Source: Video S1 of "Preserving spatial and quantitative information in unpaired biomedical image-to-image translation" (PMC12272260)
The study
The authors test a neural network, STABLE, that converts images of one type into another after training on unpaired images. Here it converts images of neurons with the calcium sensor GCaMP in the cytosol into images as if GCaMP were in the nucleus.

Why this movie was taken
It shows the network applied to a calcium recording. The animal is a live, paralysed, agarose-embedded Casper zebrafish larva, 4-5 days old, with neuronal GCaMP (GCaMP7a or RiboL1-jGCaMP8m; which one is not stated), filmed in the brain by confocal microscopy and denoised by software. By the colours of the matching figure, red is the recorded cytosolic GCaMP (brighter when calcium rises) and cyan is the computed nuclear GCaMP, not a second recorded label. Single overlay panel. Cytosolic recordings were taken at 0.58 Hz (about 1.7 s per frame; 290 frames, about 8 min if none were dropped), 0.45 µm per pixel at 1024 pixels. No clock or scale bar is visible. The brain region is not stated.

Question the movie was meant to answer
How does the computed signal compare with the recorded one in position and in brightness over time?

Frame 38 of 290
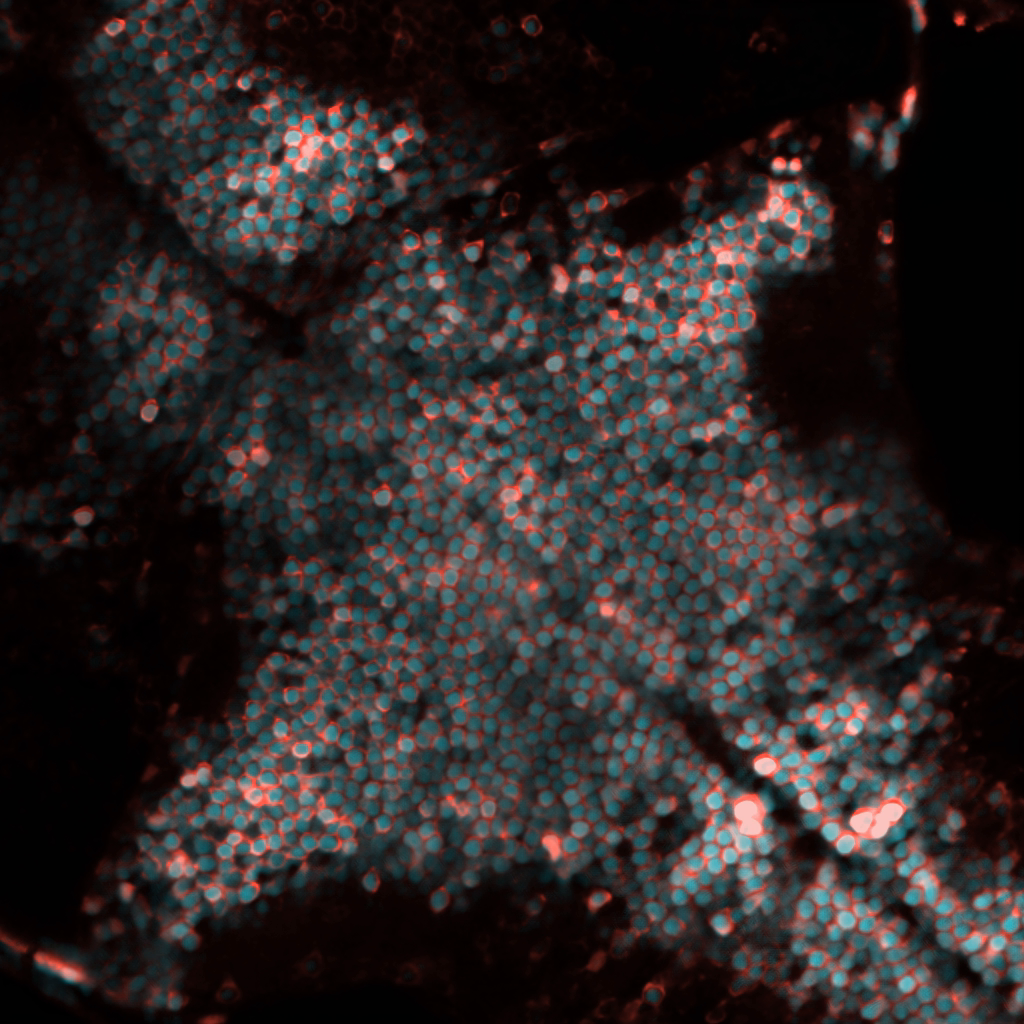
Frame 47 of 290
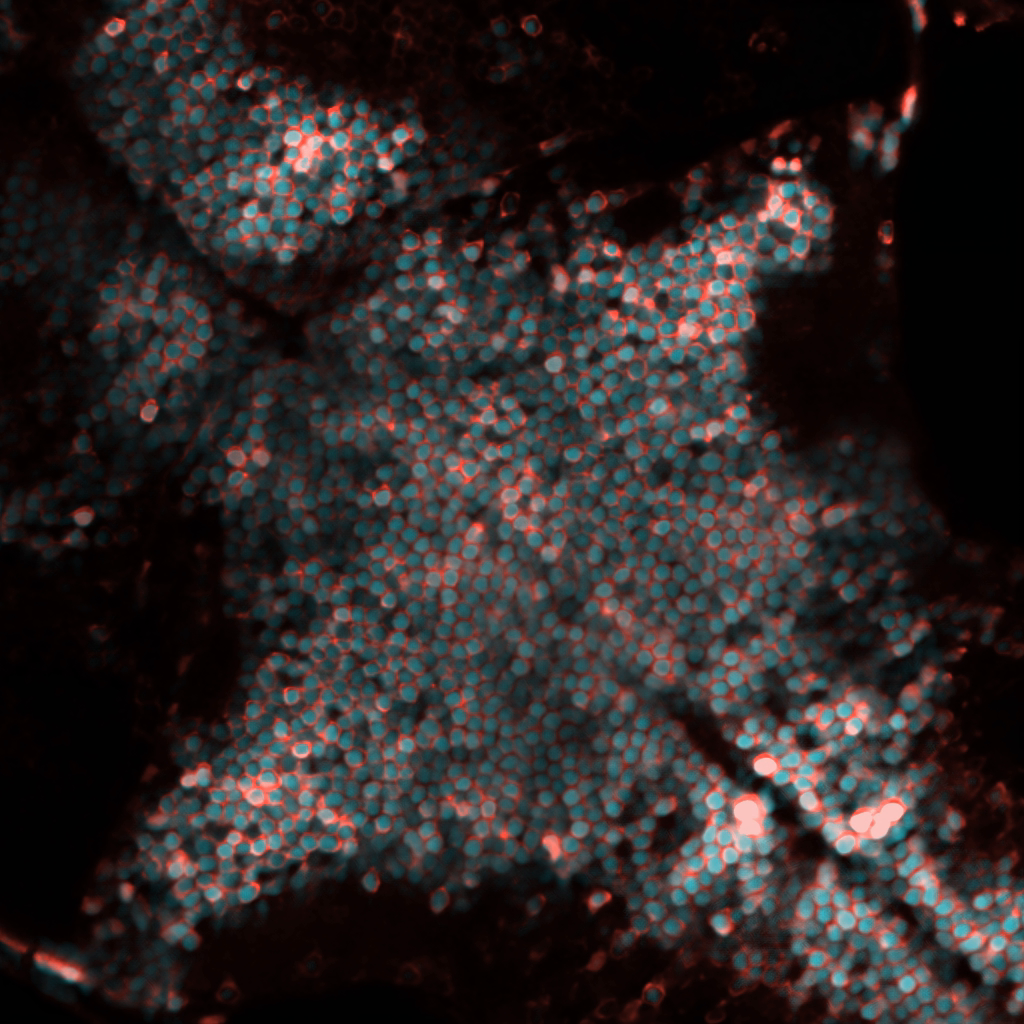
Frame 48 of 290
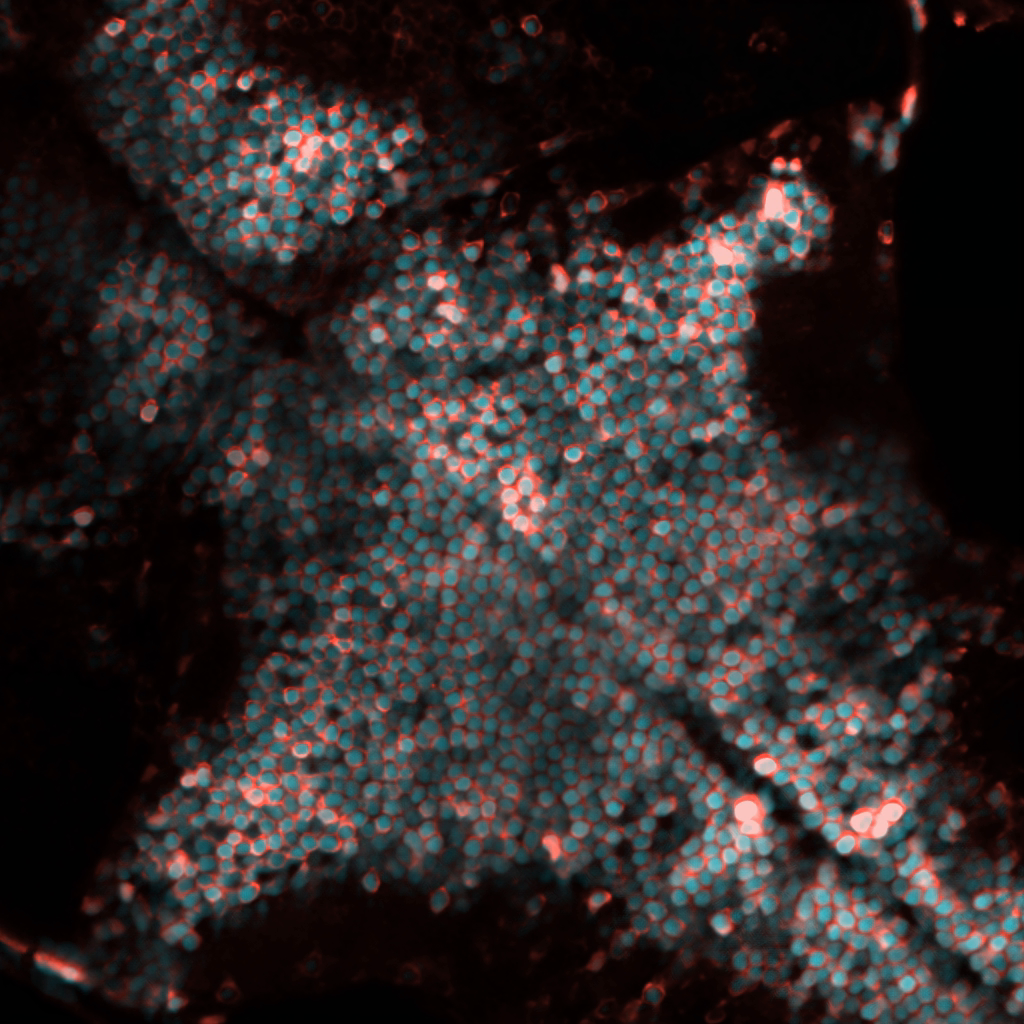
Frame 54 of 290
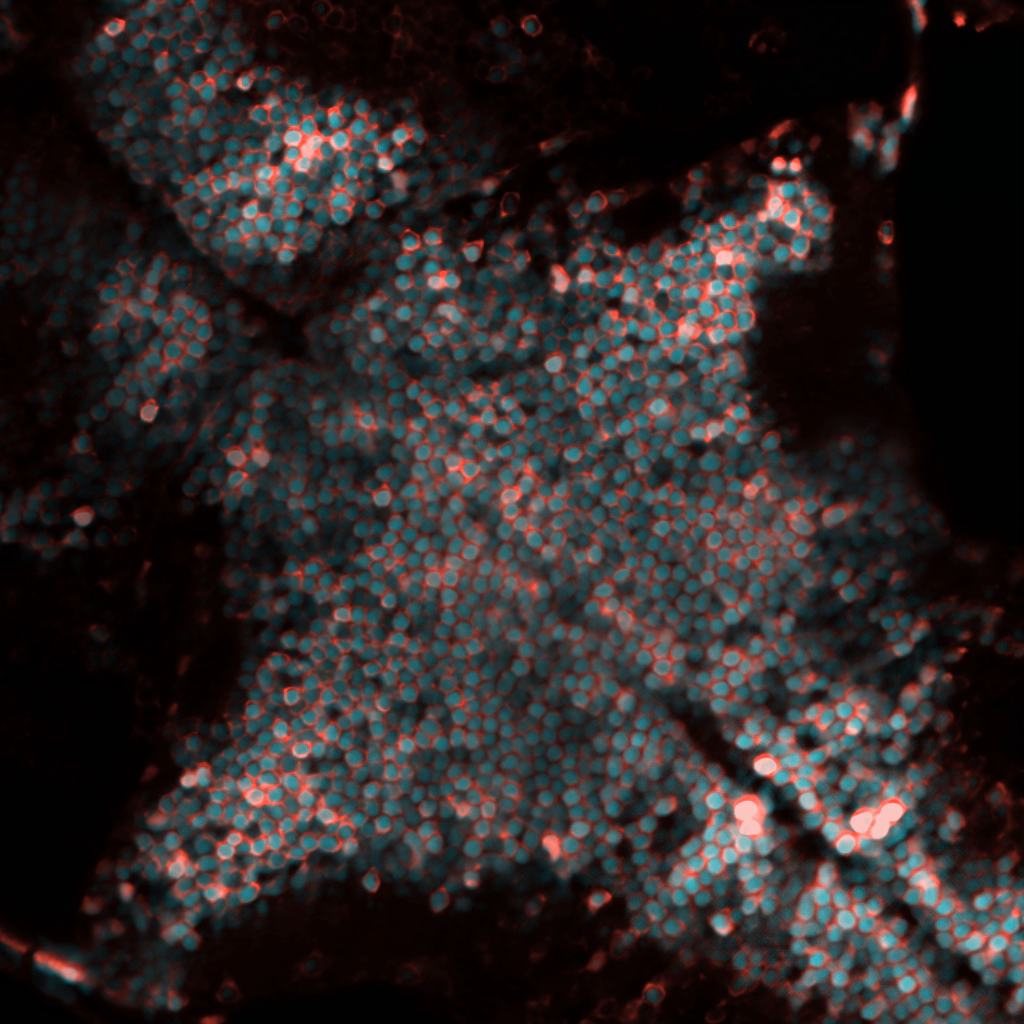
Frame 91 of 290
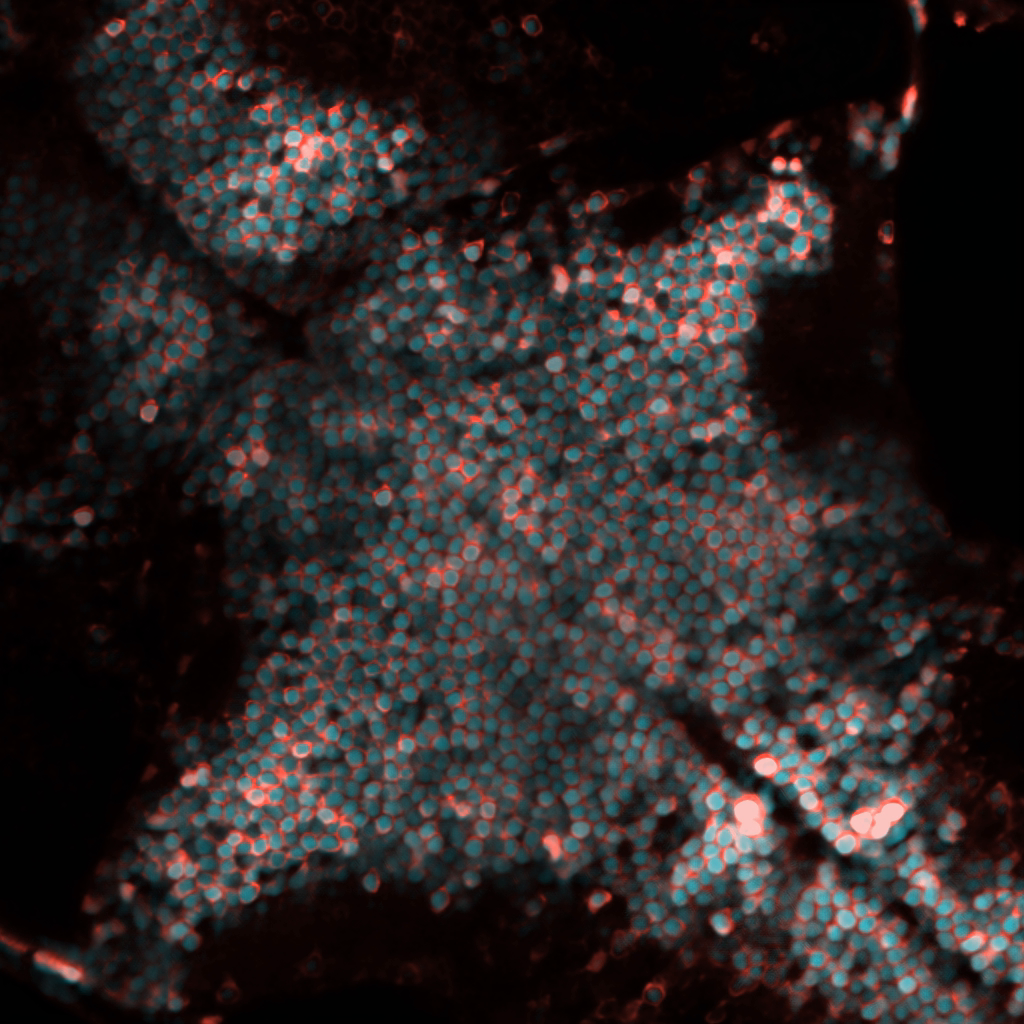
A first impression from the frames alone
Six strongly one-sided population bursts, three per side, with a sharp midline border. Seen: near frames 3, 167 and 218 the half opposite the midline cluster brightens (20 to 38% of cells). At 48, 266 and 287 the cluster's half brightens (31 to 55%). The other half stays at about 3 to 8%. Onset takes one or two samples and decay about 5 s. Established: left and right anterior hindbrain populations in larval zebrafish can be active in antiphase and bias turning (PMC4841782, PMC10171858). Inference: this may be the same circuit in a paralysed fish, but the region is unstated, bursts are sparse and irregular, and the side order repeats (opposite twice, then cluster twice), so strict alternation is not shown. The quiet half did not fall measurably, so mutual inhibition is not shown either.

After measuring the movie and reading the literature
One half of a fish hindbrain flares alone
In one paralysed baby zebrafish, dozens of neurons on one side of what looks like the hindbrain brighten together for a few seconds while the other side stays mostly quiet, sometimes on one side and sometimes on the other, much like known brain signals for turning or shifting gaze.

What cannot be tested comes first. The movie has no motor, eye or stimulus record, no registered brain region and one fish, so why the bursts happen is unknown. The paper's two other movies are MRI and planarian data.

What is seen: in the recorded cytosolic channel, one half of the central cell field brightens while the other stays mostly quiet. The cluster half lit in 53, 87 and 57 of 158 rostral cells at frames 48, 266 and 287, against 2, 14 and 1 of 130 opposite. The other half lit in 35, 21 and 52 of 130 cells at frames 3, 167 and 218, against 10, 7 and 4 of 158. No splice, drift or saturation would make this.

The first reader's claim of six bursts, three per side, with a sharp midline border needs narrowing. A line fitted to each burst without anatomy follows the midline in 4 of 6, three cluster-side and one opposite, all above the strongest of 186 quiet frames. Frame 3 is split at a lateral patch and frame 167 is barely split. At least seven further weak one-sided events exist, and the order of sides does not differ from random. Patterns within a side recur (0.58-0.63 among 48, 266 and 287; 0.69 for 3 and 218), but 167 does not match 3, and by simple counts reuse of cells is only slightly above chance. The quiet half shows no clear fall.

About ten steadily bright cells near the caudal midline dip at the strong bursts of either side. The dip is partial at frames 3, 48 and 167, absent at weak bursts 81 and 97, and also occurs without bursts. A brief focus shift is possible, so I give this little weight.

My best explanation is spontaneous turn or gaze command activity in the hindbrain, at 0.65. Paralysed larvae are known to show mostly ipsilateral hindbrain activity at fictive turns (PMC4841782) and a left-right oscillator linked to gaze (PMC5608914). The regular rhythm and the contralateral fall reported there are not seen here. Figure S1F appears to show this field labelled RiboL1-jGCaMP8m. Because the sensors differ, I withdraw my earlier argument from the short decay. One-sided sensory responses, or a mixture of event types, remain open.

The paper uses the movie to show image translation and plots three single cells (Fig 1G). Its figures of this experiment and the supplements I searched never compare brain sides. The bursts are real, unreported there, and look like an ordinary instance of known biology.

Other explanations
1. ARTR/HBO slow antiphase state (0.2, nested above). For: one side mostly at a time. Against: quiet for tens of seconds, no ~20 s rhythm, A/B correlation outside bursts only -0.10.
2. Escape/struggle or one-sided sensory response (0.2). For: stimuli unrecorded; frame 3 lies near recording start. Against: both sides, irregular times, no stimulus described. Untestable here.
3. Several different event types rather than one mirrored pair (0.3 as contributor). For: 3 and 167 differ in border and 167 in cells. Against: 48, 266, 287 and 218 behave alike.
4. Tilted plane sampling different groups per side (0.15 as contributor). For: asymmetric field. Against: does not explain a strong border at both A and B bursts.
5. Abnormal discharge (0.05). Against: brief, midline-limited, tectum-like cells near flat.
6. Motion, scaling or splicing for the bursts (0.02); brief axial shift for the dips (0.25).

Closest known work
Nearest: PMC4841782 (opened). Same: spontaneous one-sided hindbrain activation in paralysed larvae. Differs: motor nerves recorded, many fish, contralateral fall; here none of these. Left as new: only that it occurs in this recording.
PMC5608914 (opened): antiphase oscillator, ~20 s period, gaze and turns; regular rhythm absent here.
PMC10171858 (opened): ARTR persistence ~10 s; here brief bursts.
PMC3674334 (opened): left/right segregation during visually driven fictive turns; no known stimulus here.
PMC6134141 (opened): swim-active hindbrain; a cerebellar cluster suppressed during moving stimuli, not shown for spontaneous bursts.
PMC4751628 (abstract only): raphe cells inhibited by light.

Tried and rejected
Sharp midline border in all six: 4 of 6. Strong reuse of identical cells by count: 64/158 v 58.6 and 33/130 v 23.5, although graded patterns do recur. Strict alternation: p 0.15-0.66 at seven thresholds. Inhibition of the quiet half: no fall. Decay as evidence against ARTR: withdrawn, different sensor. Edge-padded baseline hid frame 1; replaced. Circular dip selection replaced by held-out bursts. Whole-field pattern correlations mix in side itself; within-side ones used instead. Cell-permutation p values not relied on.

